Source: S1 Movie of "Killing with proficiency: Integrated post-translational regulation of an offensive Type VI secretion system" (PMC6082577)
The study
The authors use single-cell microscopy and genetics to ask how the Type VI secretion system (T6SS), a contractile machine that fires toxic proteins into other cells, is controlled after translation in the bacterium Serratia marcescens Db10.

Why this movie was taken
It is the wild-type reference for a comparison with a mutant lacking the phosphatase PppA (S2 Movie). Cells carry GFP fused to TssB, a protein of the T6SS sheath, at its normal chromosomal location. Bright green foci mark polymerised sheaths, either extended (before firing) or contracted (after firing). Green GFP is overlaid on grey DIC images of the cells. The four panels (2 by 2) are four example fields, all wild type. Cells are on a minimal glucose agarose pad at 30°C. Widefield, deconvolved images; the GFP comes from one Z-section. One frame every 90 s for 30 min (21 frames). No clock or scale bar is printed.

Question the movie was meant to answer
Where in the cells are TssB-GFP foci found over 30 min, and how do their positions behave with time?

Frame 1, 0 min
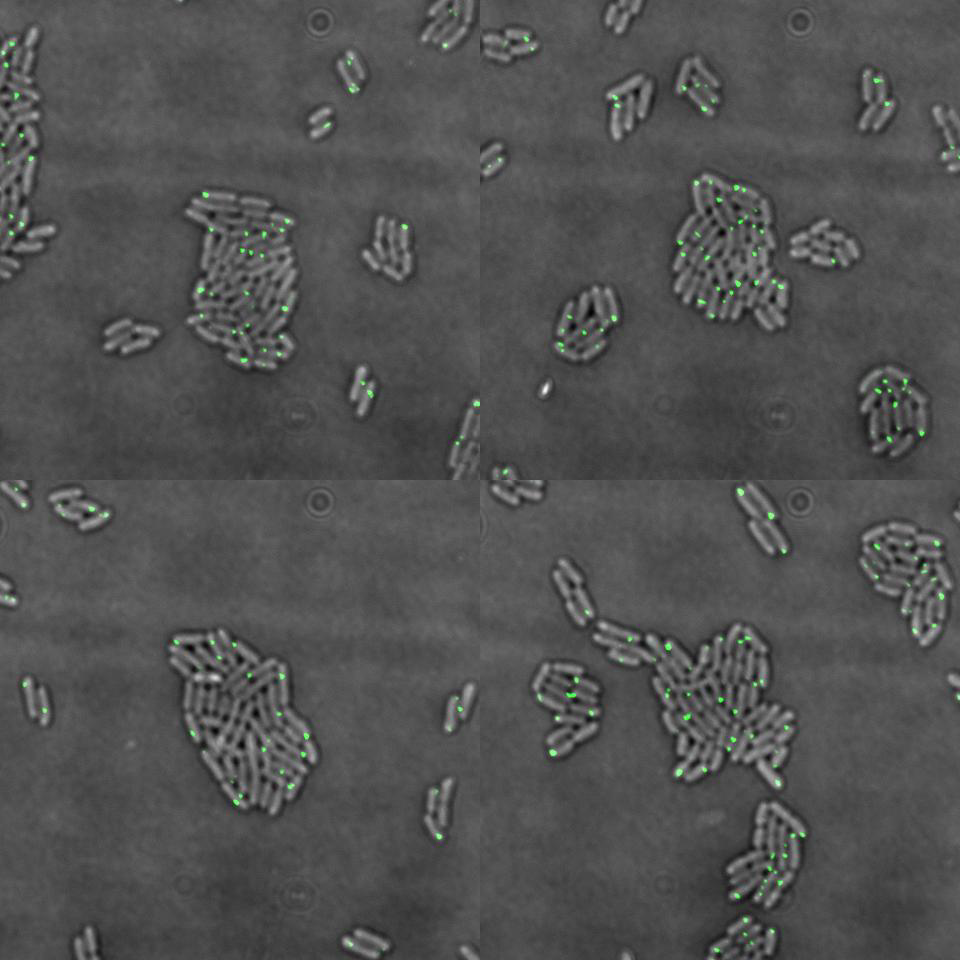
Each *Serratia* cell can build a T6SS, in which an envelope-spanning complex and baseplate anchor a cytoplasmic TssB-TssC sheath wrapped around an Hcp tube with a toxin-loaded spike. From other work, sheath contraction drives tube and spike out of the cell, then the ATPase ClpV (TssH) dismantles the sheath so its subunits can be reused. Sister cells are protected by immunity proteins, so kin can fire on each other without harm. Assembly is controlled after translation by the kinase PpkA and the opposing phosphatase PppA. This wild type has both, and the movie asks where sheaths form and whether successive sheaths reuse or change sites.

The cells are in small clusters and single-layered microcolonies, and a good share already have polymerised sheaths, seen as compact TssB-GFP foci. Many foci lie at or near poles, others along the sides; some cells have more than one, and many have none, though a single Z-section will miss some. Even two-cell groups away from the large colonies carry foci, so assembly does not need a crowd, which fits an "offensive" system that needs no incoming attack. One frame cannot separate extended from contracted sheaths, or show whether positions are stable.

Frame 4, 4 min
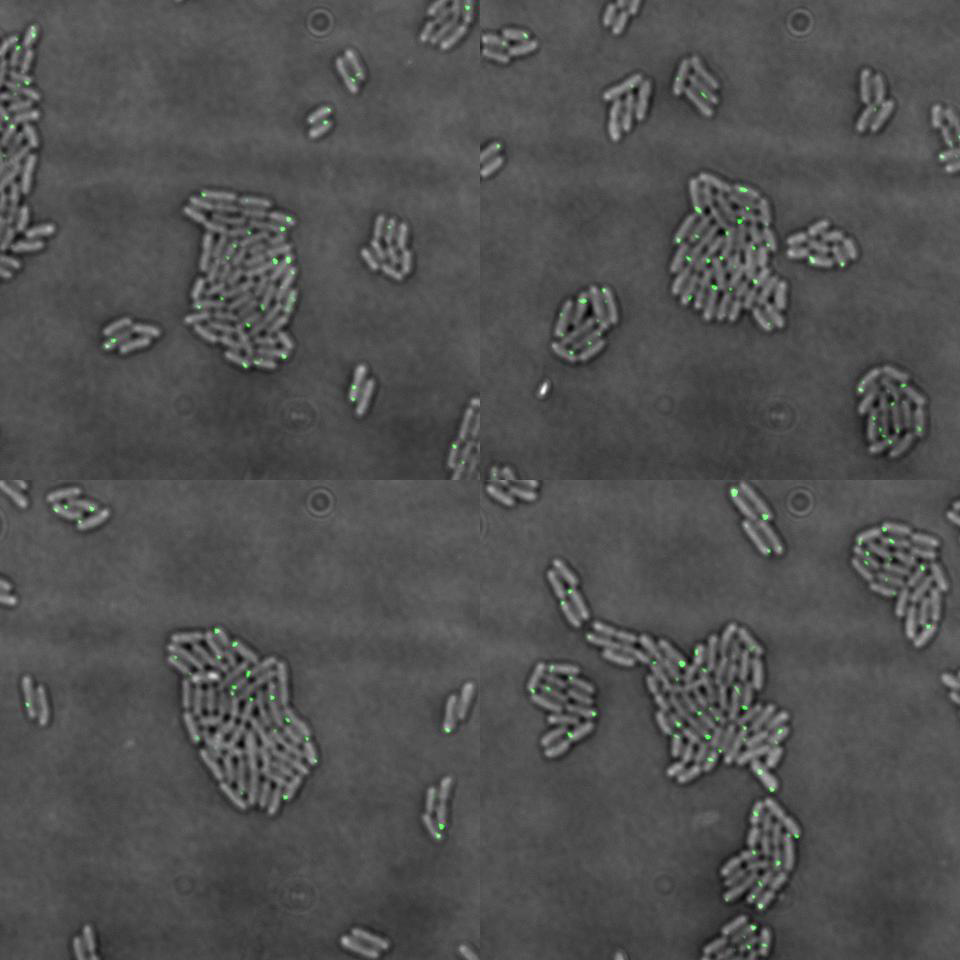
The cells are taking sheaths apart and building others at different sites within minutes. In the large colonies most TssB-GFP foci do not keep their place from one 90 s frame to the next, while new ones appear at other poles, along the sides or in neighbouring cells. The cells have barely moved or grown, so the relocation happens inside them. TssB is probably being recycled through firing and ClpV disassembly. In *Vibrio*, assembly takes 20-30 s, contraction under 5 ms and disassembly tens of seconds (PMC4632598), so whole cycles could pass unseen here; sheaths leaving the single Z-section would also look like loss. Visible foci fall by about a fifth, from roughly 240 to 180, whether by bleaching or real loss.

Not every site is brief. In one isolated group of two side-by-side pairs joined end to end, foci remain at an outer pole and near the cell junction throughout; the polar one dims by 3 min and is bright again by 4 min, so either one sheath persists or the site is reused. In a nearby small cluster, a bright polar focus lasts to 3 min, then is gone at 4 min. A few short streaks may be extended sheaths. Wild-type positioning thus looks mostly mobile, with some sites held for minutes.

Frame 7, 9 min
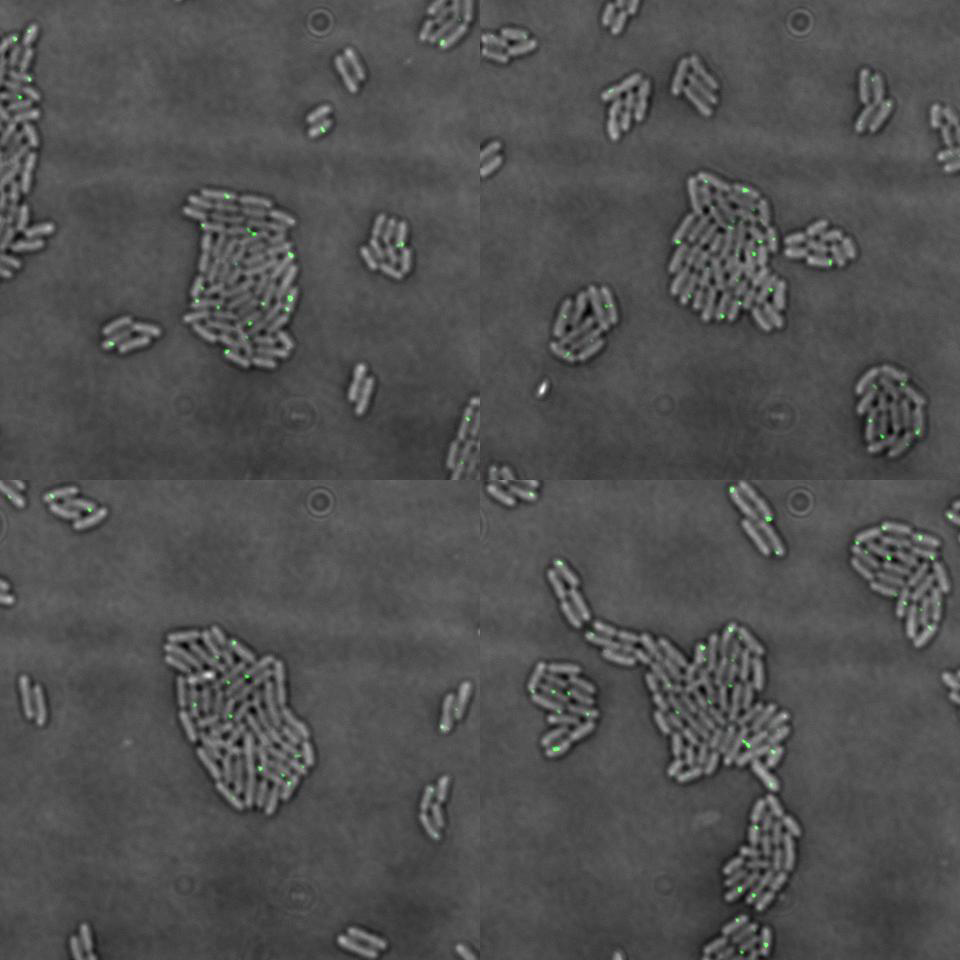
The cells keep redistributing their sheaths, and most assembly sites remain short-lived. The four cells at the tip of a chain leading to one large colony show this well: their TssB-GFP foci near the cell junctions are gone by 6 min, and by 9 min a focus sits at the outer pole of the outermost cell. The cells have hardly grown, so new sheaths are probably built largely from subunits already present, including those released from dismantled sheaths. Fewer are visible overall, about half the number at the start, so loss is outpacing visible rebuilding or the label is bleaching.

The held sites are now more convincing, but they are a minority. The isolated double pair keeps its outer-pole and junction foci throughout, with a second junction focus appearing briefly at 8 min, while its far-end focus fades by 6 min and returns. That flicker suggests reuse of a site, although focus drift could mimic it. In a small group beside another large colony, one outer pole has carried a focus in every frame so far, weakening by 9 min. Elsewhere, a polar focus kept from 4 to 8 min is lost by 9 min.

At 9 min, one cell in the large colony shows a short TssB-GFP streak, possibly an extended sheath not yet fired, although two touching foci would look similar.

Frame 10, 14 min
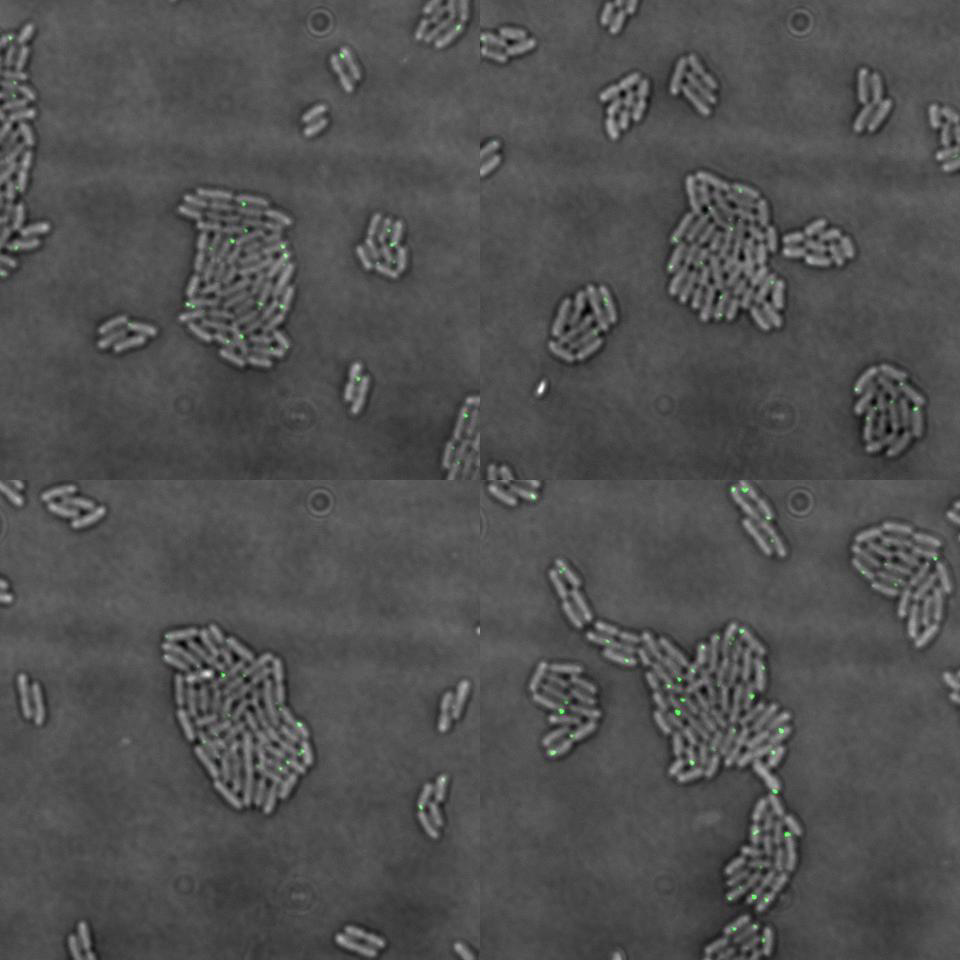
The cells keep cycling sheaths between sites, and the bridging cell between the large colony and the cluster below it shows how this looks in one cell. It has a weak TssB-GFP focus in its outer half at 9 min, a brighter one along its body at 10 min, and one right at the pole facing the cluster by 14 min. Either one sheath shifted poleward or new ones replaced it; 90 s sampling cannot decide.

The held sites look less fixed than I suggested. The isolated double pair keeps foci at its outer end and junction, but by 14 min there are two at that end, in neighbouring cells. Its far-end focus comes and goes, and by 14 min one lies along a cell's side. At the chain's tip, the polar focus disappears at 10 min and weak foci return near there by 14 min, probably rebuilding close to an old site. The outer pole in the small group beside another colony also goes dark by 12 min.

The cells divide as they do this. The outer cells of the double pair and the bridging cell develop mid-cell constrictions, with little lengthening, so held sites are being passed to shorter daughters.

The population of visible sheaths shrinks in all four fields, to about a third of the starting number. Bleaching would explain this, as would a real fall in assembly. Wild-type assembly probably favours no single lasting site.

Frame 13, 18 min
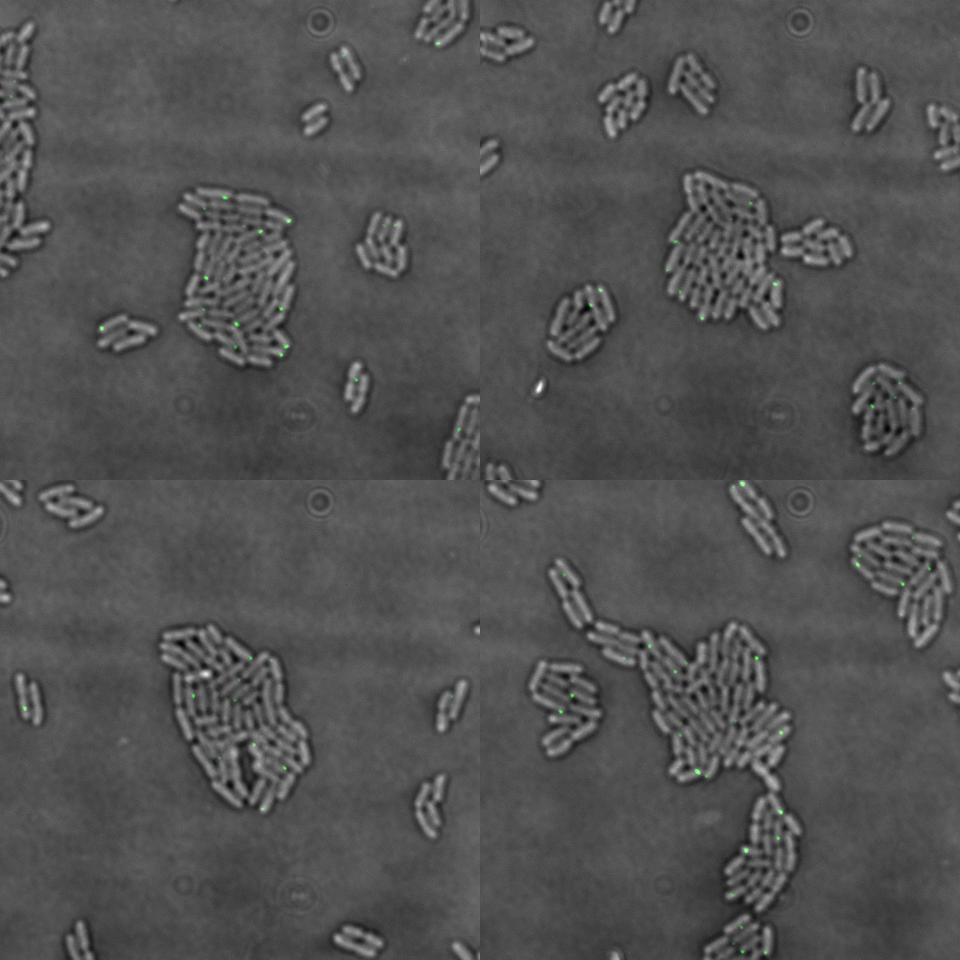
The cells are still dismantling and rebuilding sheaths, and two small groups bracket how long one can stay visible. A four-cell group loses its two TssB-GFP foci between 14 and 15 min as one returns at the outer pole it occupied for the first 9 to 10 min; that is gone by 16 min. In the small group beside it, no clear focus is visible at 14 min, a bright polar one is present at 15 min and persists at 16 min, and none remains by 18 min. These two appearances last from under 3 to under about 5 min, but the return to a used pole shows that some sites favour assembly.

The bridging cell has lost its polar focus. In the isolated double pair the junction focus, bright again at 16 min, is gone by 18 min, and the bright outer-end focus that remains belongs to the neighbouring cell rather than the one that first held it. Fewer foci show overall, about 57 from 83, though bleaching or focus drift could explain that.

In one large colony, a gap opens abruptly between 14 and 15 min and persists. One long cell in the middle of a row is missing from the plane, while those on either side stay almost in place and cells just above it reorient. It probably lysed or was squeezed out of the layer; nothing ties its loss to T6SS firing.

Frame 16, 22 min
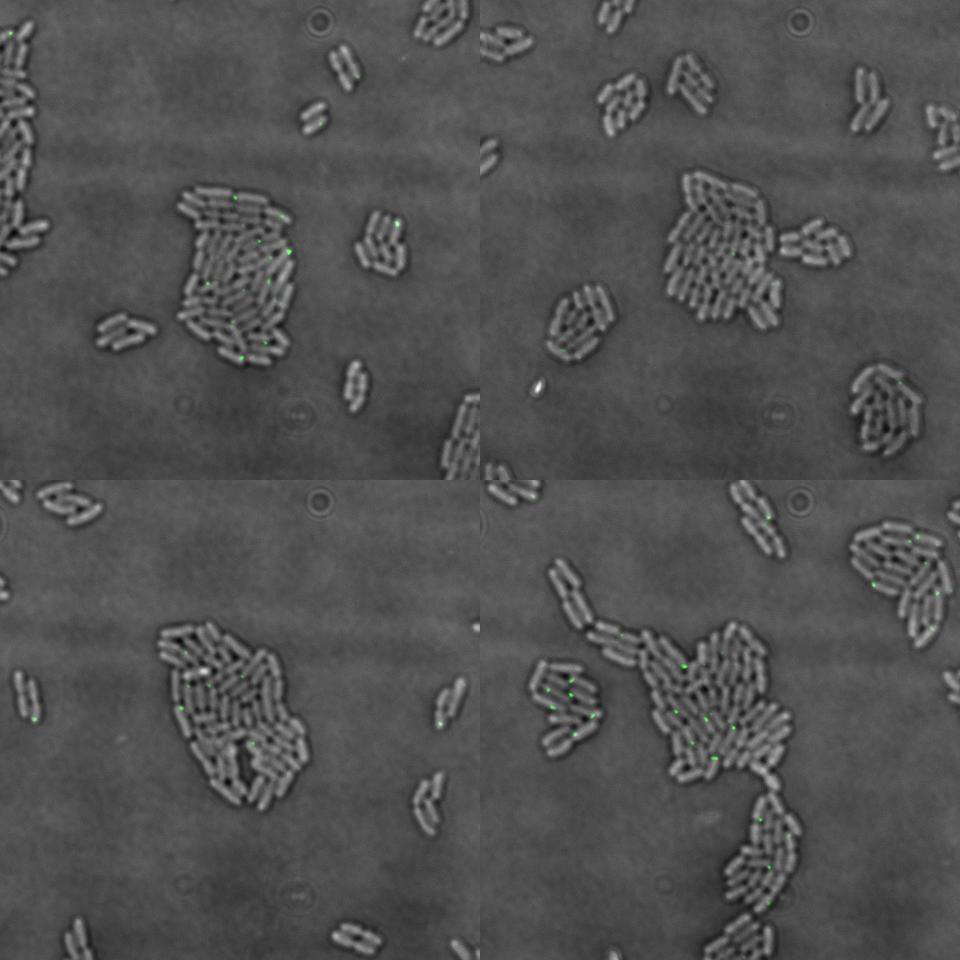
The cells keep dismantling sheaths and building new ones, and even the last favoured end of the isolated double pair has now gone dark. The bright TssB-GFP focus at its outer end is lost by 20 min, and by 22 min only a faint one shows near the junction. The cell with that last outer-end focus now reaches the limit of the field, so a sheath at its very tip could be missed, but its neighbour's pole is in view and empty. This supports sites that are held or reused for minutes, but not permanent ones.

In one large colony, a polar focus at the colony edge appears at 20 min and is still there at 22 min, while a neighbouring one is bright only at 21 min and weak before and after. Sheath lifetimes, or the pace of rebuilding at one place, therefore differ even between adjacent sites.

The overall fall continues, from about 57 to 35 visible foci, so bleaching remains a good explanation. One small cluster goes from two or three to about six between 18 and 22 min, which shows that its cells can still build sheaths but does not exclude fading of the label. Another field has almost no foci left at 22 min after declining steadily from the start, which looks more like gradual loss of signal than a sudden stop in assembly.

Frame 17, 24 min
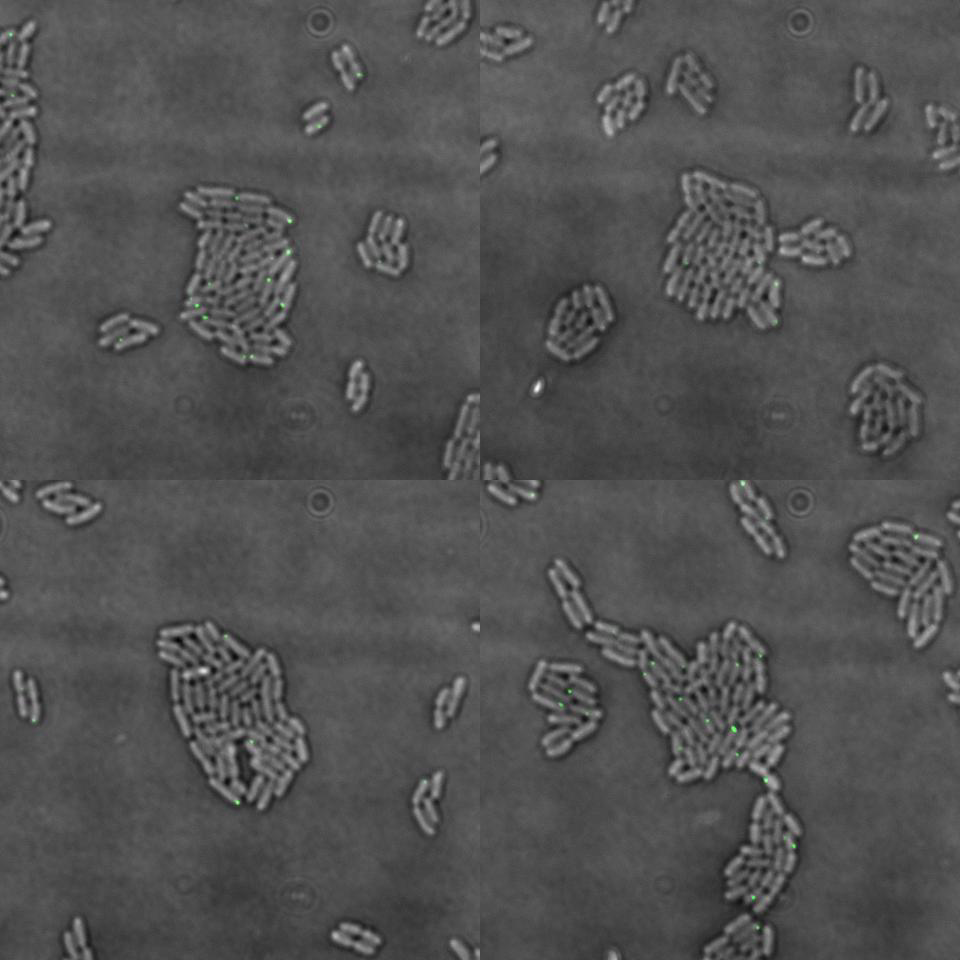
The cells replace much of their sheath population within one 90 s interval, and neighbours do so independently. The small cluster that had about six TssB-GFP foci at 22 min now has only two or three, while in the adjacent large colony one bright focus has faded and a previously weak one has become the brightest. That brightening in place probably reflects continued polymerisation, or contraction packing the same subunits more densely.

The bridging cell, dark at 22 min, has a focus again, this time at its mid-cell constriction, where two new poles are forming, rather than at its former pole, so it can rebuild elsewhere after a quiet period. By contrast, the edge focus first seen at 20 min is still in place. Its neighbour, bright at 21 min, is barely visible now, so two sheath sites a fraction of a cell length apart have behaved quite differently.

The nearly empty field now shows two weak foci in a side lobe, so those cells can probably still assemble sheaths, though focus drift or bleaching may hide others.

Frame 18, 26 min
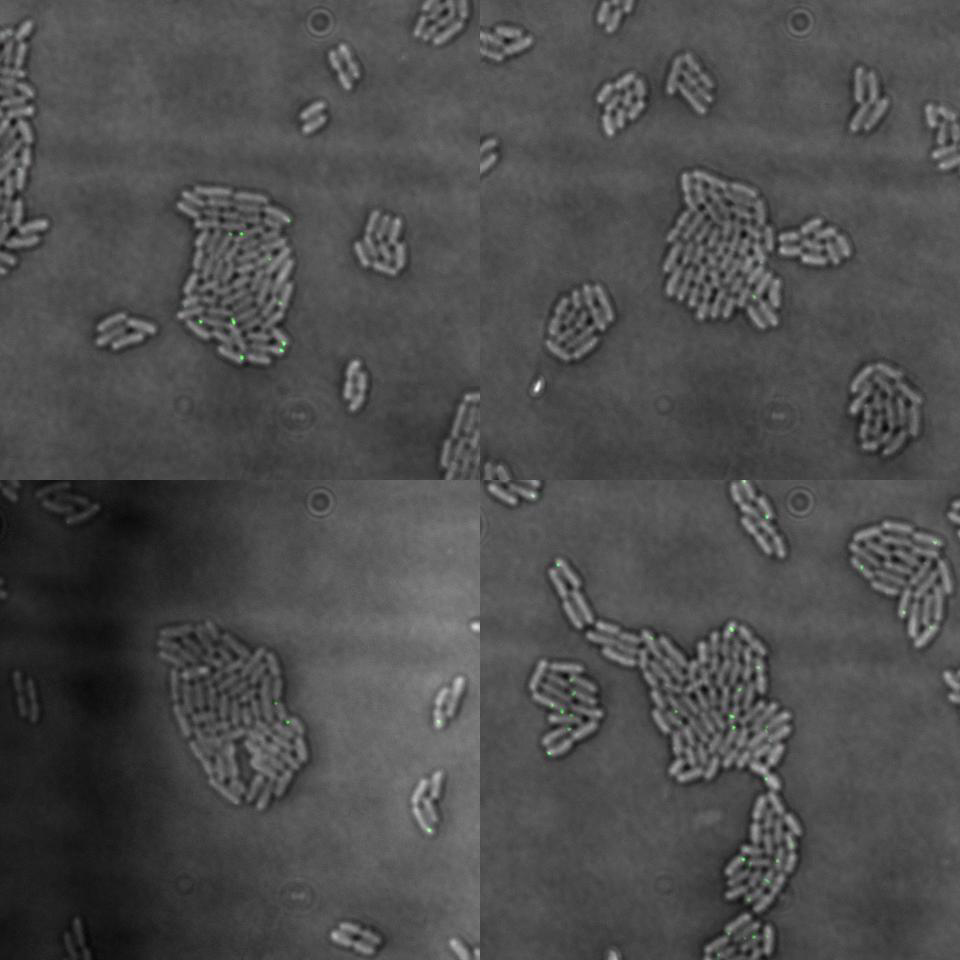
The cells again replace most of their visible sheaths in one 90 s interval, and the small cluster shows that a drop in foci need not mean reduced capacity to assemble. That cluster, which had two or three TssB-GFP foci at 24 min, now has about six or seven, several of them at new sites. The cluster below the bridging cell also gains foci in its interior while losing those at its edge. Probably each cell draws repeatedly on a shared subunit pool, although focus drift could add to these swings.

Renewal near old sites still occurs: the chain's outermost cell again has a focus at its outer pole. In the small group beside the colony with the gap, a focus returns to an outer pole that was occupied for the first 9 to 10 min and briefly at 15 min. The bridging cell keeps a fainter focus at its mid-cell constriction.

In the colony with the gap, the foci at an outer pole and beside the gap disappear as two arise along the opposite flank. The uneven transmitted light there is not a cellular change, and the gap is unchanged.

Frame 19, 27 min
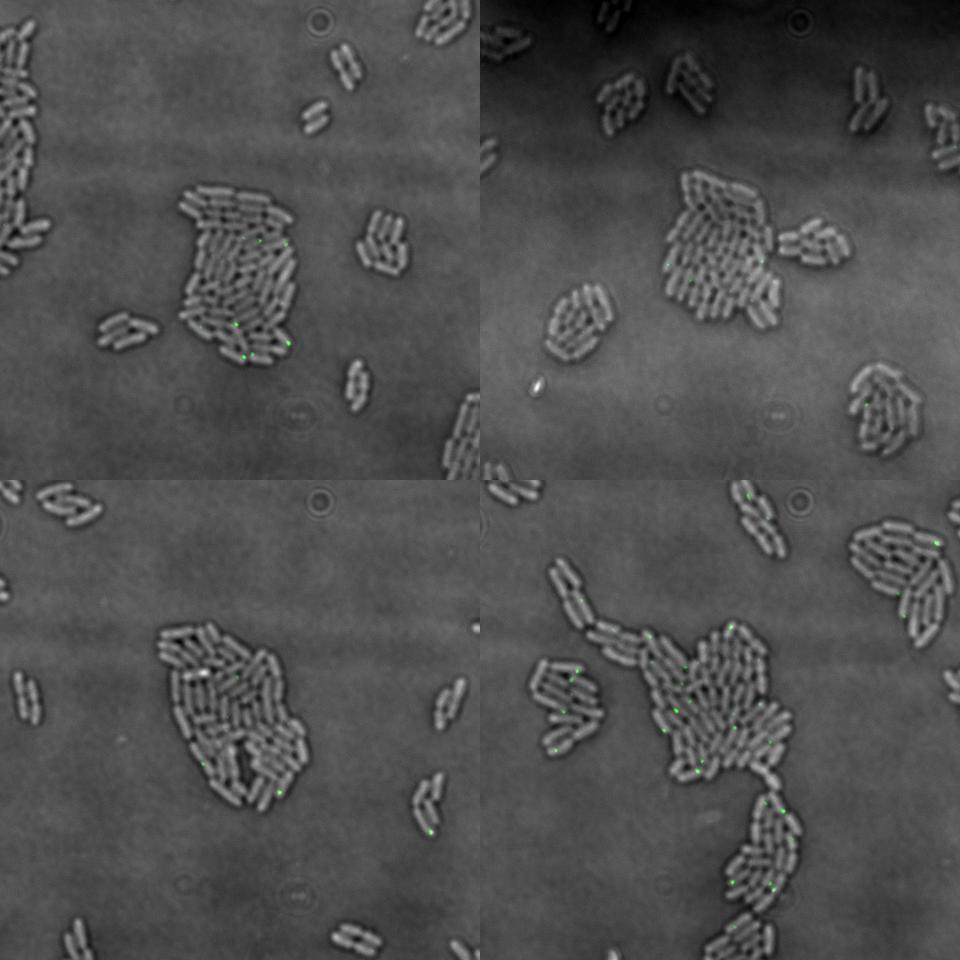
The cells again turn over most of their visible sheaths, but a few sites hold through the same interval, so assembly and disassembly are not synchronised across a colony. In the colony with the gap, both TssB-GFP foci on one flank are gone, while a bright focus appears at an outer pole near the gap and a weak one on the opposite flank. In the small group beside it, a polar focus stays put.

In the colony joined to the chain, a bright interior pair of foci fades, a weak focus elsewhere becomes bright in place, and one at the outer edge persists. Growth or contraction of an existing sheath could explain the brightening.

The small cluster drops from six or seven foci to about three or four, and the chain's tip loses its polar focus, so that site is again reused only intermittently. The bridging cell's focus is no longer visible. The nearly empty field gains a few weak foci, so its cells remain assembly-competent.

